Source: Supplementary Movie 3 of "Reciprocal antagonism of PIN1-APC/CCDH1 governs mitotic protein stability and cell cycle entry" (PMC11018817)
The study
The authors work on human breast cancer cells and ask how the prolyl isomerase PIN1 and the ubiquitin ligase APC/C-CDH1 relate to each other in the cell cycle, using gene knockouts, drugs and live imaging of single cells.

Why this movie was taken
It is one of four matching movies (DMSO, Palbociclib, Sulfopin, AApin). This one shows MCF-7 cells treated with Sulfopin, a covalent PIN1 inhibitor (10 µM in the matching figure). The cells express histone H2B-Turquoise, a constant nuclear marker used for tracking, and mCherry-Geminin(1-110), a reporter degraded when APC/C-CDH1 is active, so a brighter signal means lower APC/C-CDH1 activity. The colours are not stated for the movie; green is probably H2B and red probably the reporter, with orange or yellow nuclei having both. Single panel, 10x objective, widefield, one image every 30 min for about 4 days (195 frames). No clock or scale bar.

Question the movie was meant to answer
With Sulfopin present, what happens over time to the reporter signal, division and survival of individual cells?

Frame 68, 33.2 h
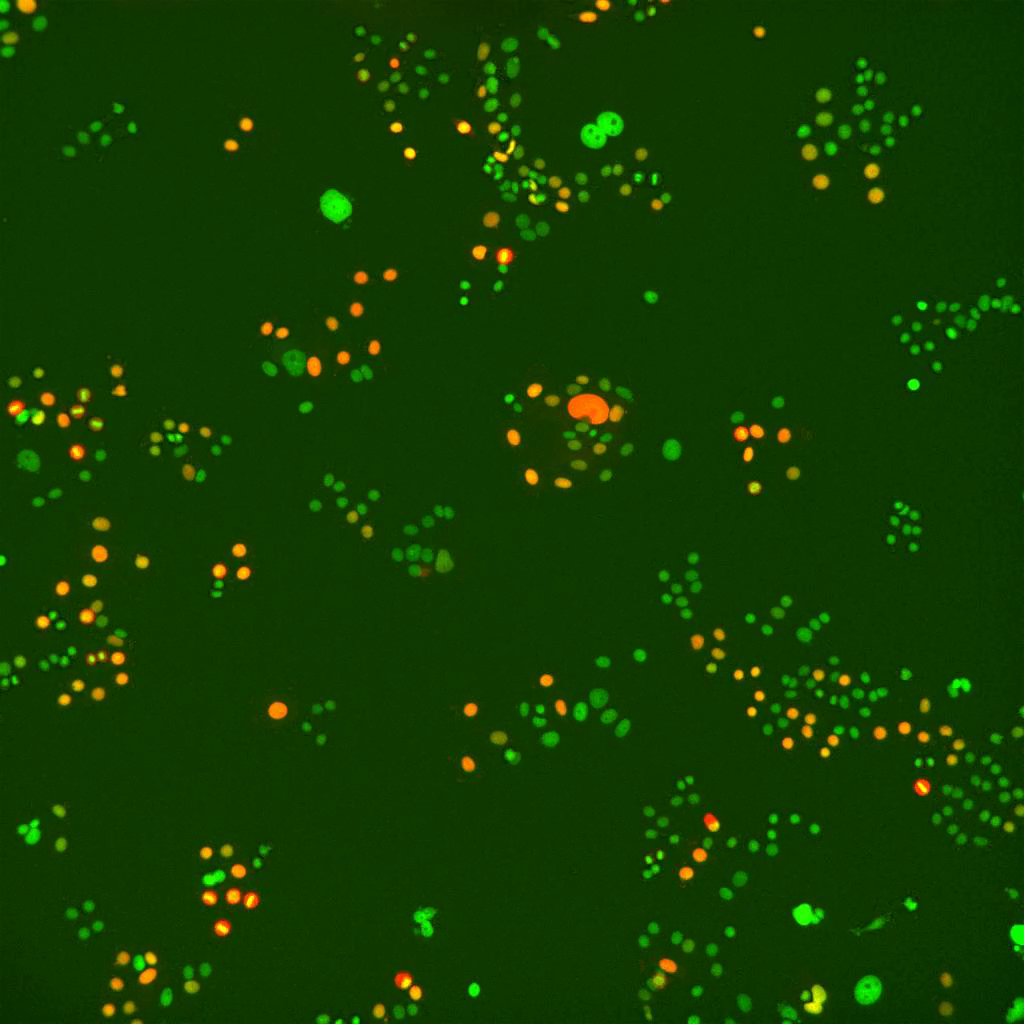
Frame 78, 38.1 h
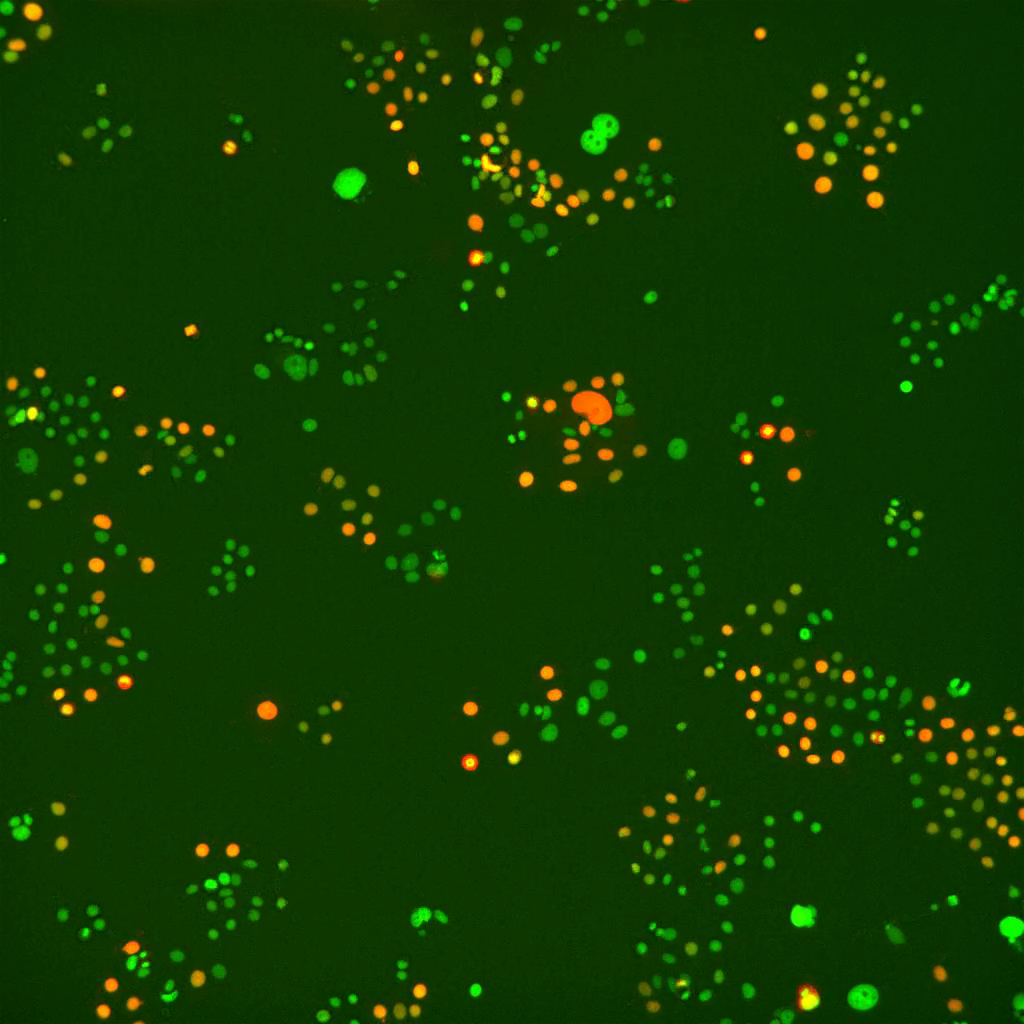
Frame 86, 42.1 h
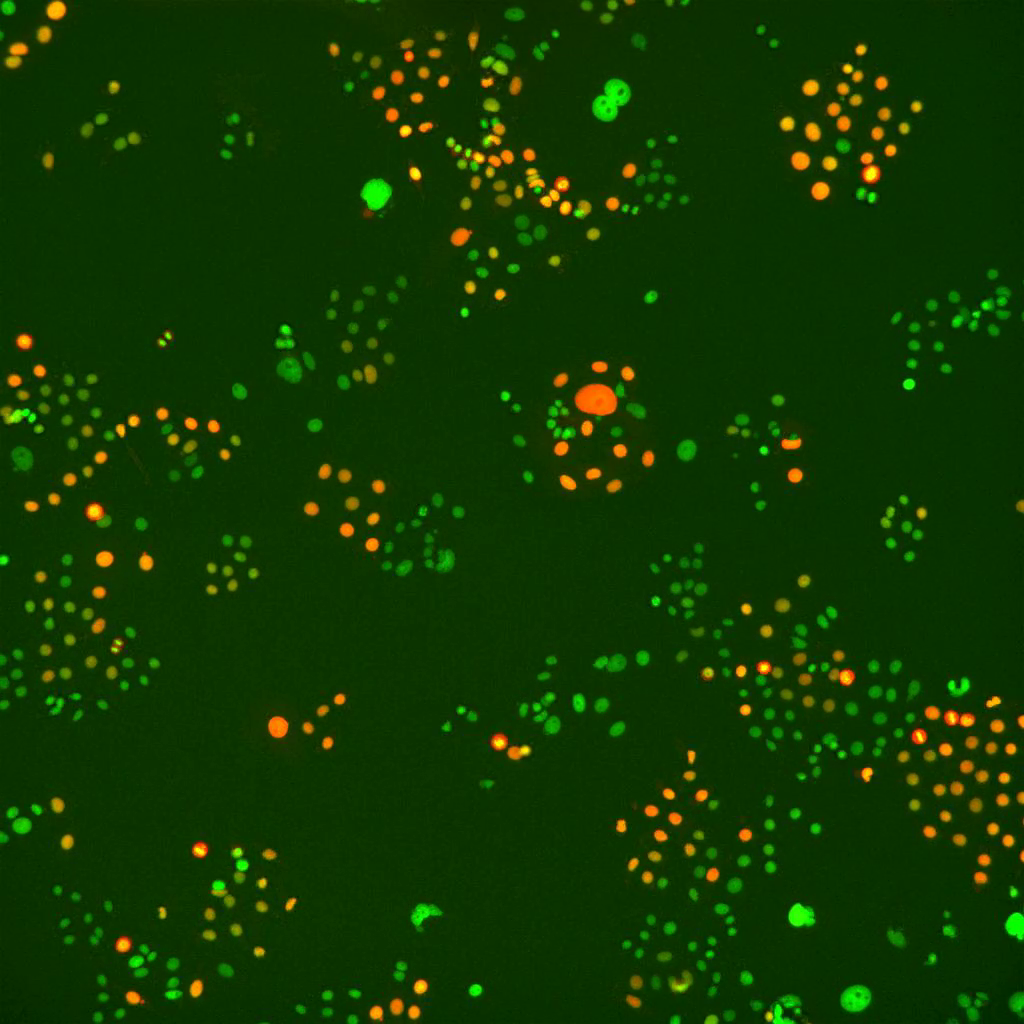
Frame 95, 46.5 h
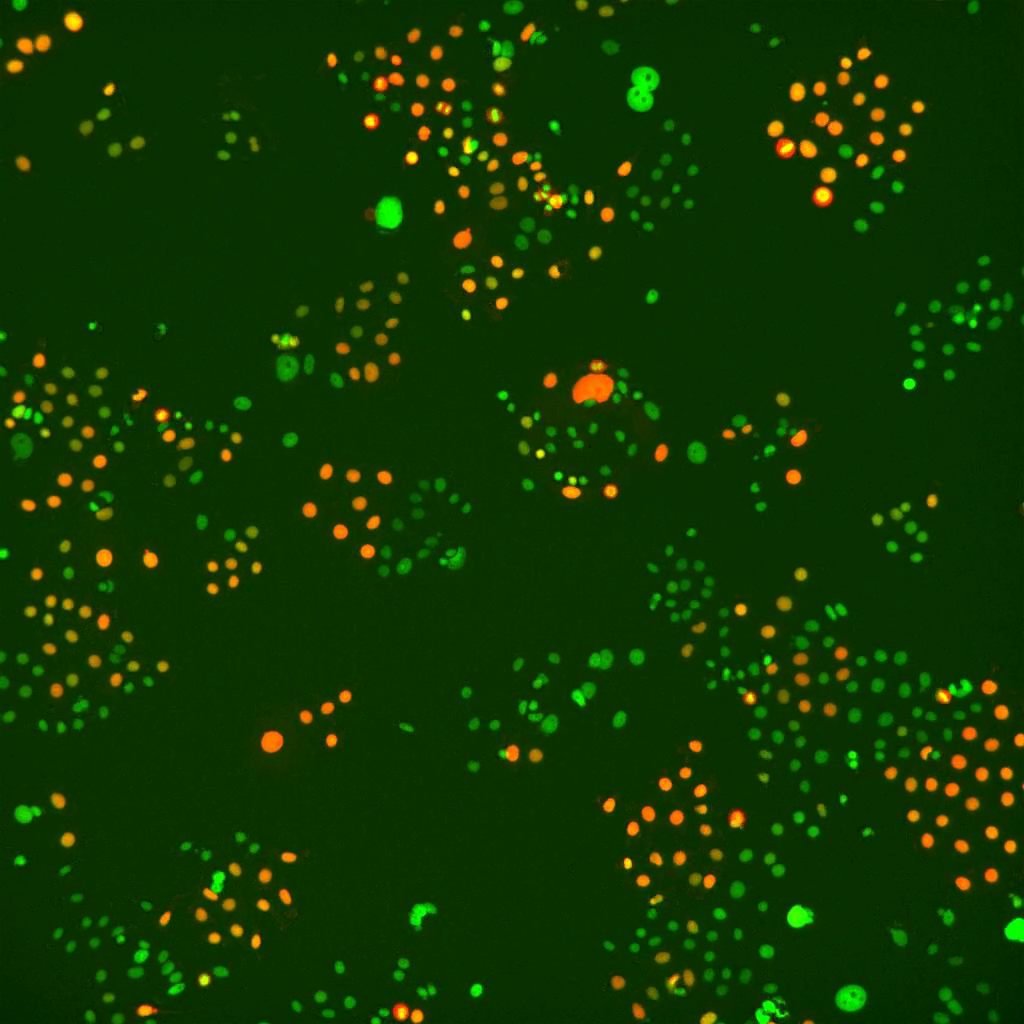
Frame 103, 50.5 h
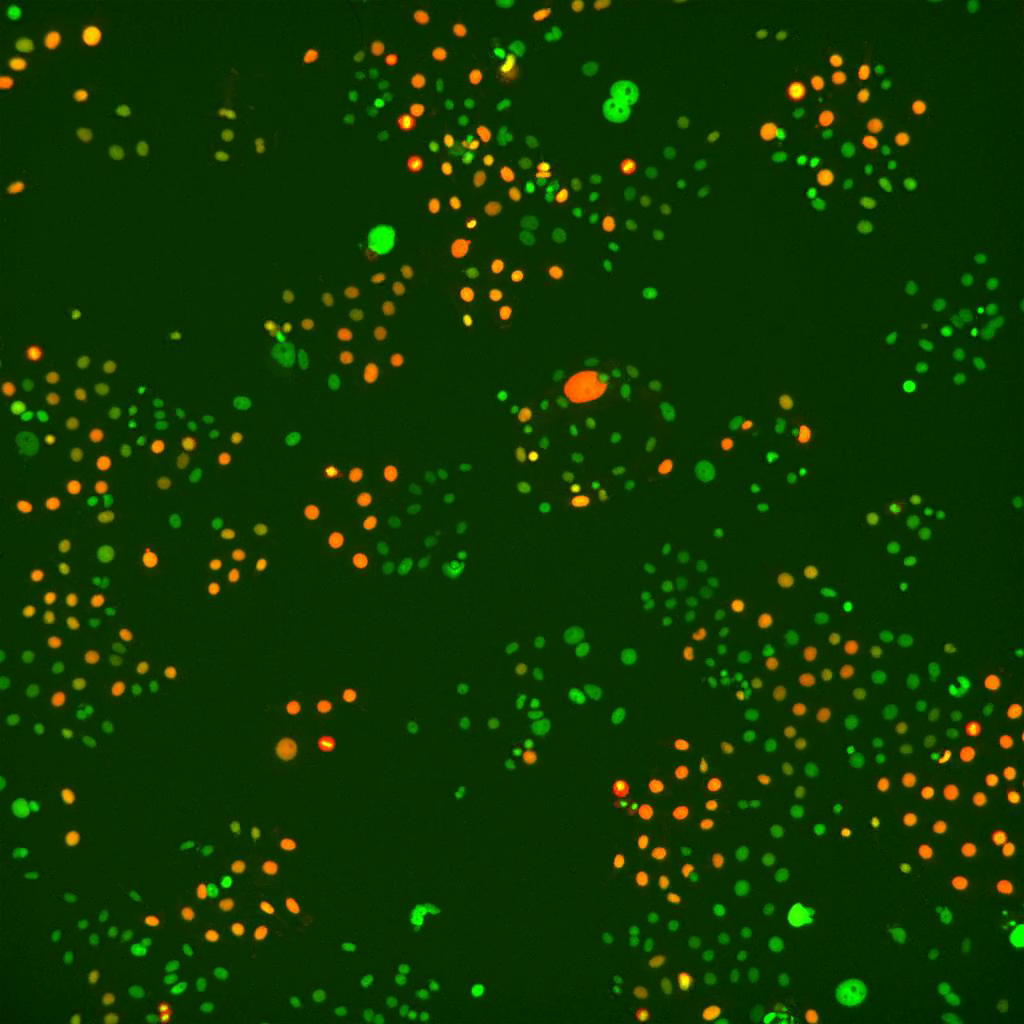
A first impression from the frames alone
The first cycle after probable drug addition has a stretched Geminin-positive phase before arrest appears. Frames: cells left of centre divide around 25.7-32 h, regain reporter by about 33-42 h and are still positive at 50-57 h, when several compact instead of dividing. Much of the 34-38 h colony also stays positive for many hours. Before the step, whole cycles took roughly 17-20 h. The reporter-positive fraction reaches about 44% at 42-48 h, up from about a third at the start, before falling to 12%. Inference: the early effect may be a longer S/G2 with APC/C-CDH1 off, followed later by a state with APC/C-CDH1 on. A simple model of immediate APC/C-CDH1 activation would not predict that order. The rise could also be clonal phasing.

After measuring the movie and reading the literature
PIN1 inhibitor stretches the division-preparation phase before arrest
After the PIN1 inhibitor Sulfopin is added, most tracked breast cancer cells that enter the DNA-copying and division-preparation phase some hours later stay in it much longer than normal before the culture falls into arrest; the source paper already reports and plots this.

Which part of the cycle is slowed, and by what mechanism, cannot be settled here: this reporter does not separate S from G2, and replication stress was not assayed. What can be tested is whether Sulfopin-treated cells keep the Geminin reporter longer before arrest. They do, and the source paper already says so.

The background jump at frame 51 occurs in all four movies, and Fig 5c marks drug addition after 24 h of imaging. I tracked nuclei and timed each reporter-on phase. Before the step, 5 of 189 Sulfopin on-phases lasted 16 h or more. Afterwards the count rose with exposure: 5 of 50, 35 of 114, then 94 of 139. In DMSO the same bins gave 5/116, 3/38, 4/64 and 1/58. Medians rose from 9.4 to 19.8 h against a flat 9.4-10.4 h. Matching by birth, the test named as a refutation, gave 20.3 h against 9.4 h for cells born at frames 65-78. Phasing may help lift the positive fraction to 0.43, but not this.

AApin, the other PIN1-inhibitor treatment, repeated the delay early (30/38) but less in later bins (5/24, 7/23), so the two treatments differ in time course. Palbociclib also lengthened the first on-phases slightly (7/43 long, 11.9 h) before new ones nearly ceased. These points limit any simple PIN1-specific reading.

The delay is not confined to failing cells: on-phases ending with new nuclei nearby were long too, 17.3 h against 10.4 h in DMSO. Nor is it mostly mitosis: condensed bright chromatin averaged 2.7 h, and subtracting it left 17.3 h against 9.9 h. Compaction is real but uncommon, 2-4% of bright-reporter objects in the stated window.

The paper states that both inhibitors "led to an extended G2/M phase" in some cells before they "eventually" reactivated APC/C-CDH1. Supplementary Fig 6j plots about 21 h against 12.5 h, and the preprint legend lists the analysis. The order the reader found surprising is the authors' own description.

What remains is a modest refinement: Sulfopin needs several hours of exposure before S/G2 entry, while AApin acts at once. Early-born Sulfopin cells show no delay in reporter onset, though intervals overlap and AApin disagrees. This comes from one field per condition, with related cells and broken tracks, and is partly visible in Fig 5c.

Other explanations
1. Clonal phasing: may add to the rise in positive fraction (DMSO itself waves 0.25-0.38) but cannot double birth-matched on-time. About 3% as the whole explanation.
2. Frame-51 background step, display scaling or bleaching: step present in all four movies, DMSO duration unchanged. About 1%.
3. Mainly mitotic arrest: adds 2.7 h on average in Sulfopin, 6.1 h in early AApin (plates). About 10% as the main cause in Sulfopin.
4. Dying or compacted reporter-retaining cells inflate duration: non-division ends are longer, but division-like runs are long too. About 4% as the whole explanation.
5. Drug action outside PIN1: not excluded for mechanism. AApin is chemically different, but ATRA plus ATO has other targets; the paper reports extended G2/M in only a small number of PIN1-knockout cells.

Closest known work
PMC11018817 (source; opened): same movies and same result, as pooled S/G2/M lengths. Left over: the breakdown by onset and birth time.
PMC9882653 (its 2023 preprint; opened for passages): its legend already lists "Distributions of S/G2 duration" for these treatments.
PMC6275231 (PIN1 review; opened for passages): says PIN1 is essential for normal G2-M transition (Cdc25C, Wee1); no Sulfopin live imaging in what I read.
PMC4202296 (search result only): longer FUCCI geminin phase after irradiation; same readout, different cause.

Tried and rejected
First segmentation gave no output, redone in a check. First robustness run crashed after R>30 for Sulfopin, rerun in a check. In-track compaction detector found little (2-4% of runs in Sulfopin, up to 5% in DMSO) because tracks break; replaced by a population count. Phasing and the frame-51 step tested against DMSO and rejected as main causes. An earlier idea that the first treated G1 is shorter is withdrawn: its interval overlaps the pre-drug and DMSO intervals. A claim that AApin shows a lasting delay is also withdrawn. Onset bins from frame 110 on were not used for the claim. Searches 33 and 34 found nothing closer than a review; 35 found the preprint.

